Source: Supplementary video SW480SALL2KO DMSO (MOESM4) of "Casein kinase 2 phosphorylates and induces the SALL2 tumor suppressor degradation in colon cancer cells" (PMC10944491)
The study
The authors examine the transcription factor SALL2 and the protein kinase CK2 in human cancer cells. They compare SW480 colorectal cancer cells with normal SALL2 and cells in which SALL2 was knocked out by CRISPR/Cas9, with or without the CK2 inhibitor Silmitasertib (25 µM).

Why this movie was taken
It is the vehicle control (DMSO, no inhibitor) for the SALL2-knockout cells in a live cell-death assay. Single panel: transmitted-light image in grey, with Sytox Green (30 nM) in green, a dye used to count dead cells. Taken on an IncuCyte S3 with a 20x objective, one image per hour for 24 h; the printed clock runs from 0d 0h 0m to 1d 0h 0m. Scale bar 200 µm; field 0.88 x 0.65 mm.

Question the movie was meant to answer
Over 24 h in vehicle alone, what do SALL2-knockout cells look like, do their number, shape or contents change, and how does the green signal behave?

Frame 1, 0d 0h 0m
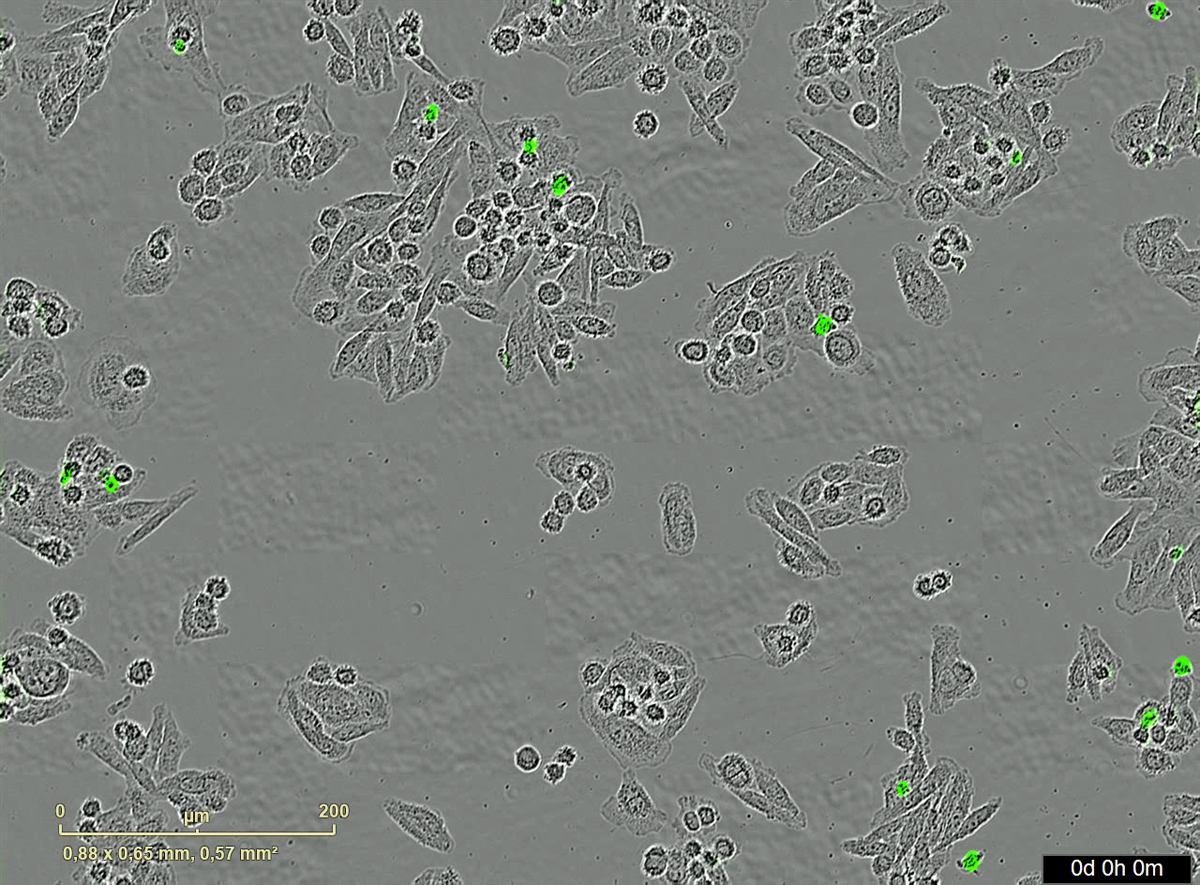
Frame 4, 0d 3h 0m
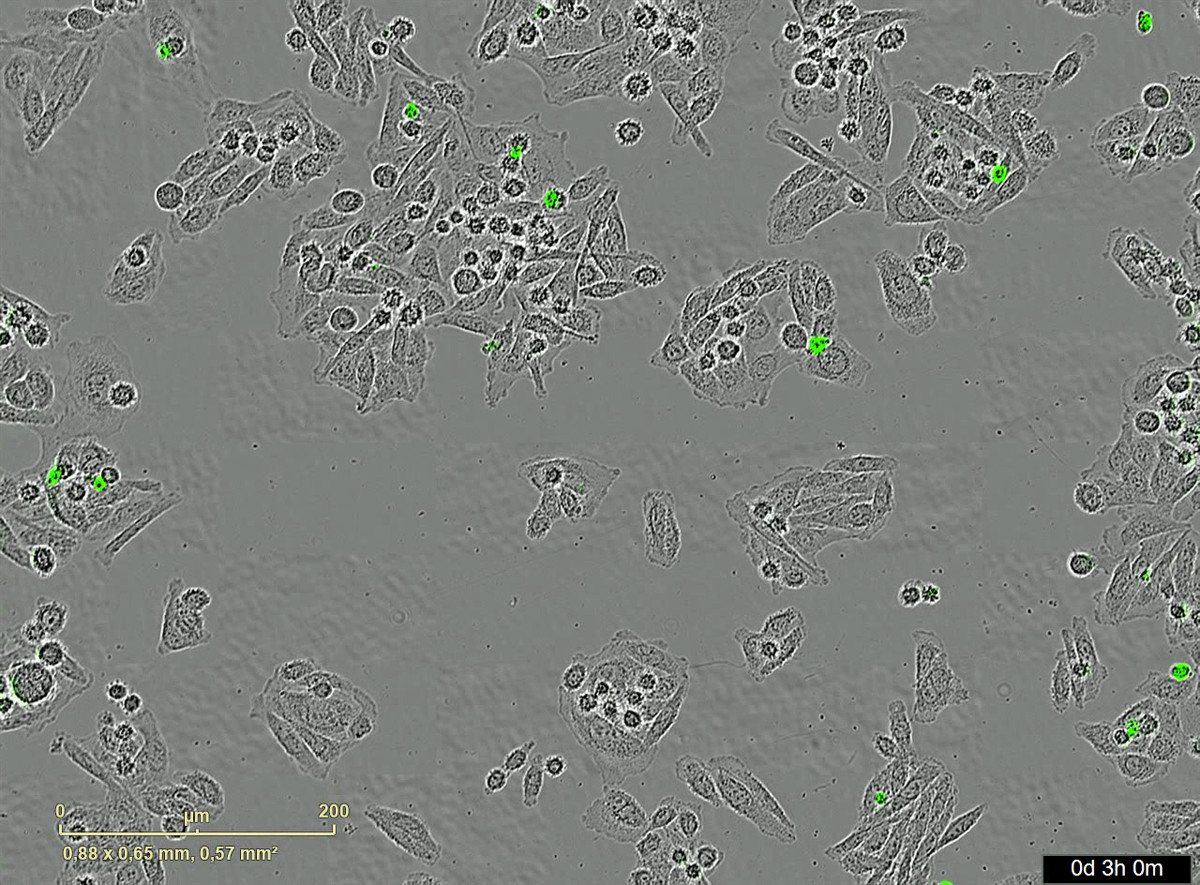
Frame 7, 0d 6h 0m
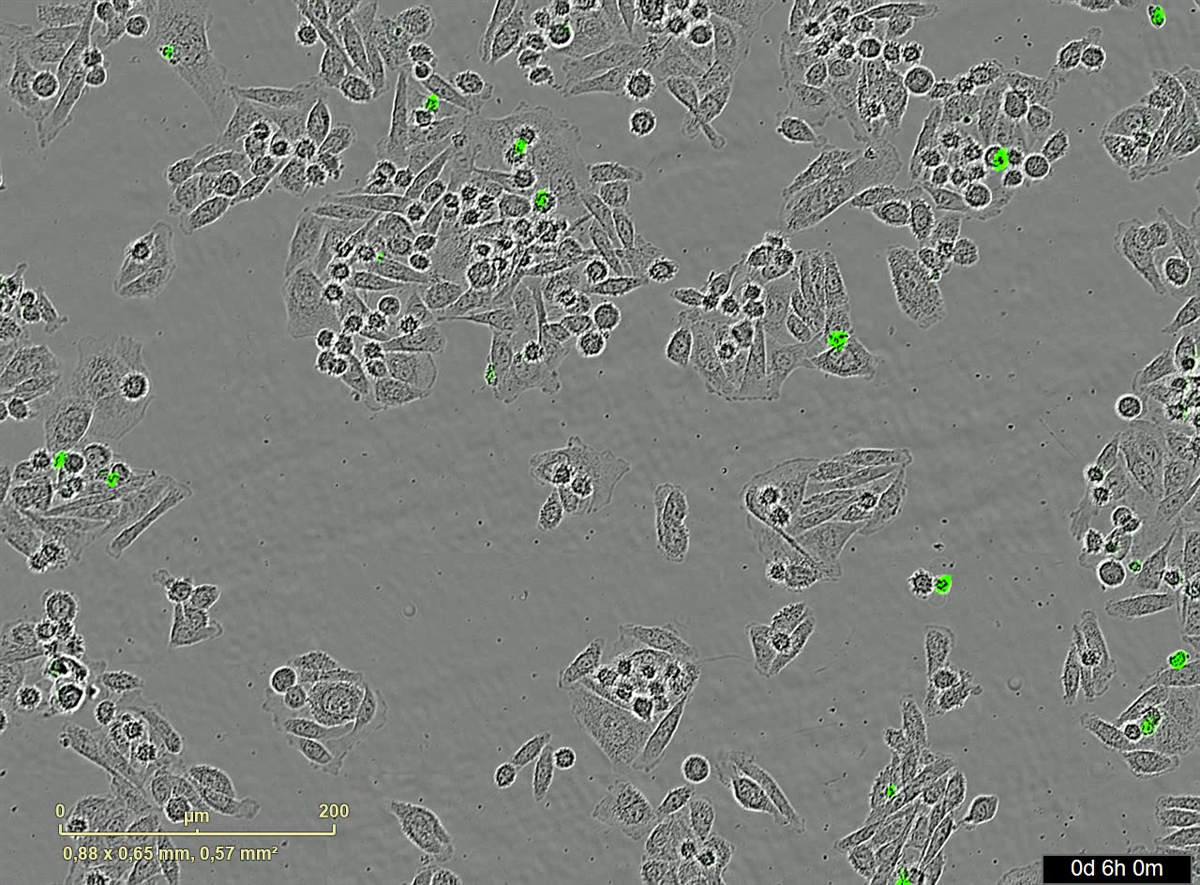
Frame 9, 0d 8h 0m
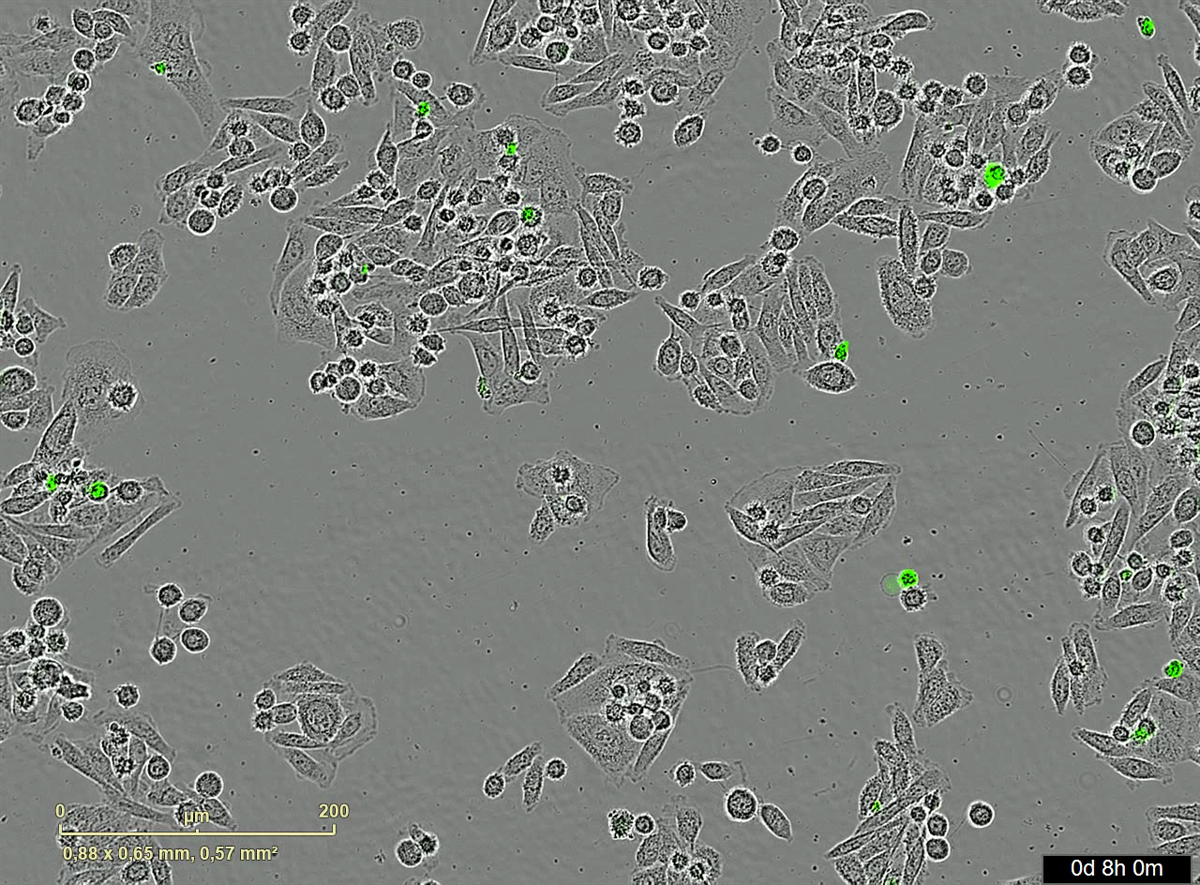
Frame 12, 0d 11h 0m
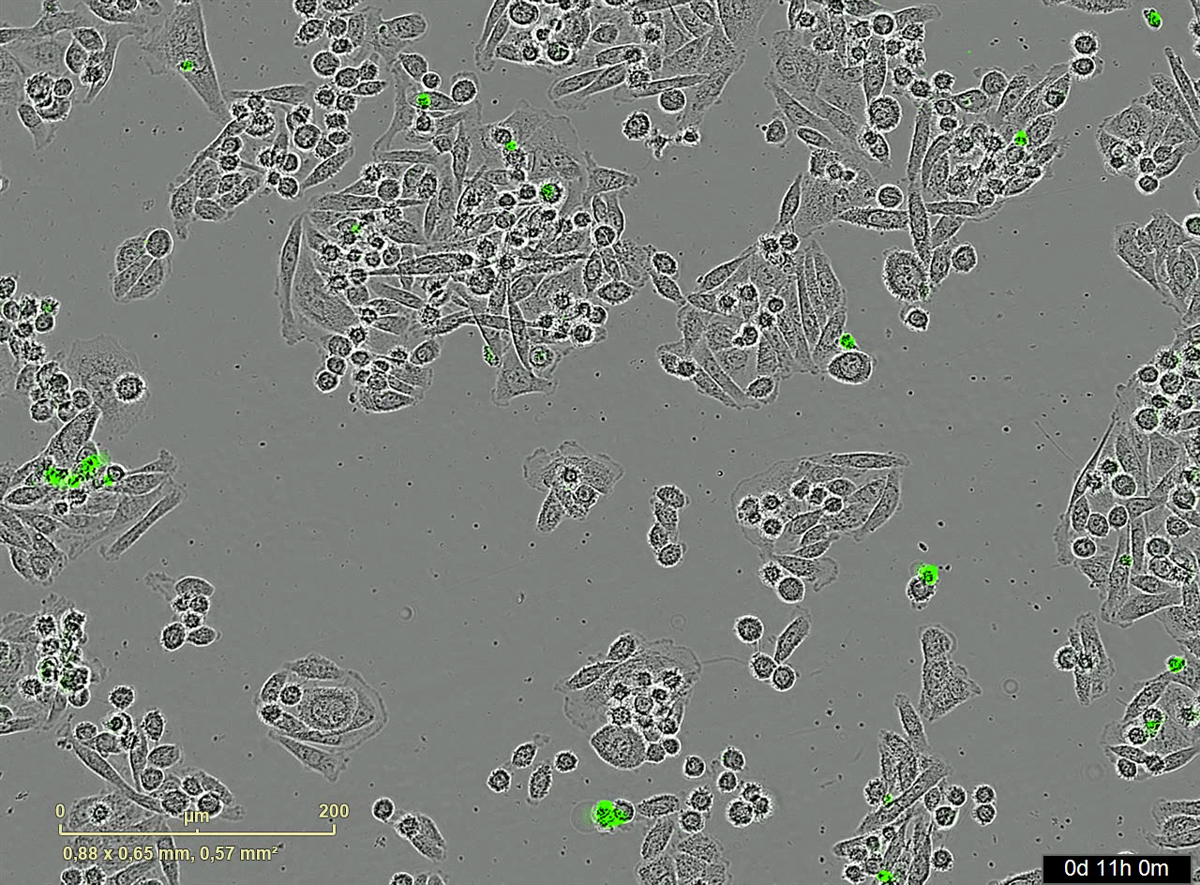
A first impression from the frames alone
A round cell stays docked on one giant spread cell for about 21 h, looks sunk into it, then is replaced by several small cells. Seen: a rough round cell sits at the margin of the same giant flat cell from 0 h. It keeps its place, neither spreading nor taking up Sytox. By about 18-21 h it looks like a dark sphere with a ring or halo inside the giant cell's outline. At 22-24 h several smaller round bodies occupy the spot. Known: epithelial cancer cells can form cell-in-cell structures (entosis), and inner cells may die, escape or divide. Inference: this could be partial or full internalisation followed by division or release. A loosely attached cell on top that finally divides is the simpler alternative. The earlier notes do not follow this pair.

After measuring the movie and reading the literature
Round cell sits on flat neighbour, then divides
One live round cancer cell rests on the edge of a large flat cell for about 21 hours, slides inward over it and is then replaced by smaller cells; a round cell with no flat cell under it went through much the same steps in the same movie, so nothing seen requires the flat cell to have swallowed it.

Whether the flat cell encloses the round one was not tested and cannot be from these images. The sequence that raised the question is real. Near the left edge one rough round cell rests on the rim of a large thin cell in 22 of 22 frames, from 0 to 21 h, without Sytox. At 22 h it is replaced by a smooth body of about 20 um and three small ones, and at 23-24 h by four small rough bodies.

The appearance of sinking comes mainly from movement. At 17-18 h the round cell shifts about 11 um inward while the host's rim stays nearly still. Its halo does not fade and it does not shrink. Against this, a thin dark crescent lies beside it at 21 h, and no known engulfed cell was available to show how the halo would behave.

The most useful comparison is a cell in the same movie with no spread cell beneath it. It stays round and rough through frame 23, enlarges by a similar factor, has the same edge contrast, turns smooth at frame 24 and is two bodies at frame 25. Small round neighbours touch it from about frame 13. A wild-type cell alone on plastic also stays round all day and ends smooth. So in these two cells neither long rounding nor smoothing needed a host, and in the wild-type one it did not need SALL2 loss. Other round cells fared differently: one spread, and one under the inhibitor broke up at 17 h without taking Sytox. Division was thus seen in 1 of 4, and absence of Sytox alone does not prove life.

Division of the docked cell is therefore likely, not shown. Its growth is weak (p=0.066 and 0.044 in two fits). The 22 h volume sum is twice that of the earlier cell, suggesting a second contributor, but the 24 h sum is not; the fits are rough. A swap of cells at 17-18 h is possible, since a small neighbour vanishes then.

SW480 is known to include partially adhesive, sphere-like cells; that this cell is one is inferred from shape. Entosis in adherent cells usually ends in degradation, though 4 of 13 inner cells exited. In the source paper, the passages, Fig. 6 and Supplementary Fig. 8 examined do not describe the pair. What remains is one pair with an ordinary likely cause: a loosely attached cell on a neighbour, then probably division.

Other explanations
1. Full engulfment then release or division, about 7%. For: dark sphere inside the host outline at 18-21 h, bright ring, crescent beside it at 21 h. Against: halo not reduced, no shrinkage; a similar sequence occurred without a host beneath in 1 cell. Published inner cells mostly degrade, though 4 of 13 exited, so survival alone does not exclude it.
2. Partial invagination, about 11%. The same crescent and ring; transmitted light cannot exclude it.
3. Round cells taking turns at the site in frames 1-22, about 10%: the largest step coincides with loss of a small neighbour at 17-18 h. At 22-24 h a second cell is about as likely as not: the 22 h sum is twice the 21 h volume, the 24 h sum is not.
4. One cell dividing into three or four, about 12%: allowed by the 24 h sum, not by the 22 h sum unless fits fail.
5. Apoptotic fragmentation, about 8%: a Sytox-negative break-up exists in another movie, but as a granular cluster, unlike the cell-sized bodies here.
6. Drift or display artefact, below 3%: drift and the field jump at frame 16 were corrected.
These overlap and do not sum to one.

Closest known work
Nearest: PMC11379671 (opened, passages read): SW480 contains partially adhesive, sphere-like cells with scarce attachment beside adherent cells. Same: poorly attached round cells in SW480. Differs: sorted populations; no hourly single-cell following in the passages read. Left as new: only an anecdote, one such cell docked on one host for 21 h.
PMC5624876 (opened, passages): entosis in adherent A431 and MCF7, hourly imaging; stages about 1, 7, 3, 3 and >24 h; 9 of 13 inner cells degraded, 4 exited. Differs: enclosure was established; here it is not.
PMC5505699 (opened, passages): entosis during or just after mitosis, also in unperturbed HCT116 and MCF7. Differs: here the cell is docked about 21 h before any division.
PMC9682130 (search opening only): Sall2 promotes detachment and focal-adhesion turnover in mouse fibroblasts; no bearing on one pair.

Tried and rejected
The island at x~300, y~700 was examined first: a large central cell there rounds at 14-21 h and partly respreads; a different group. Automatic counts of long-lived round bodies (20 h or more, strict score: 43 knockout DMSO, 17 wild-type DMSO, 15 knockout Silmitasertib) are not used to compare genotypes: the gallery shows identity swaps and dead cells. An automatic search for fully isolated bodies found 0 in the main movie, 2 in wild-type DMSO (one of them Sytox-positive debris) and 0 in knockout Silmitasertib. It missed the by-eye free cell in the main movie and the inhibitor-treated one, so its zeros are not evidence of absence. My earlier statement that no crescent was seen was wrong: one is visible at 21 h. I had also called the main-movie control free of any contact; that is now narrowed to no spread cell beneath it.

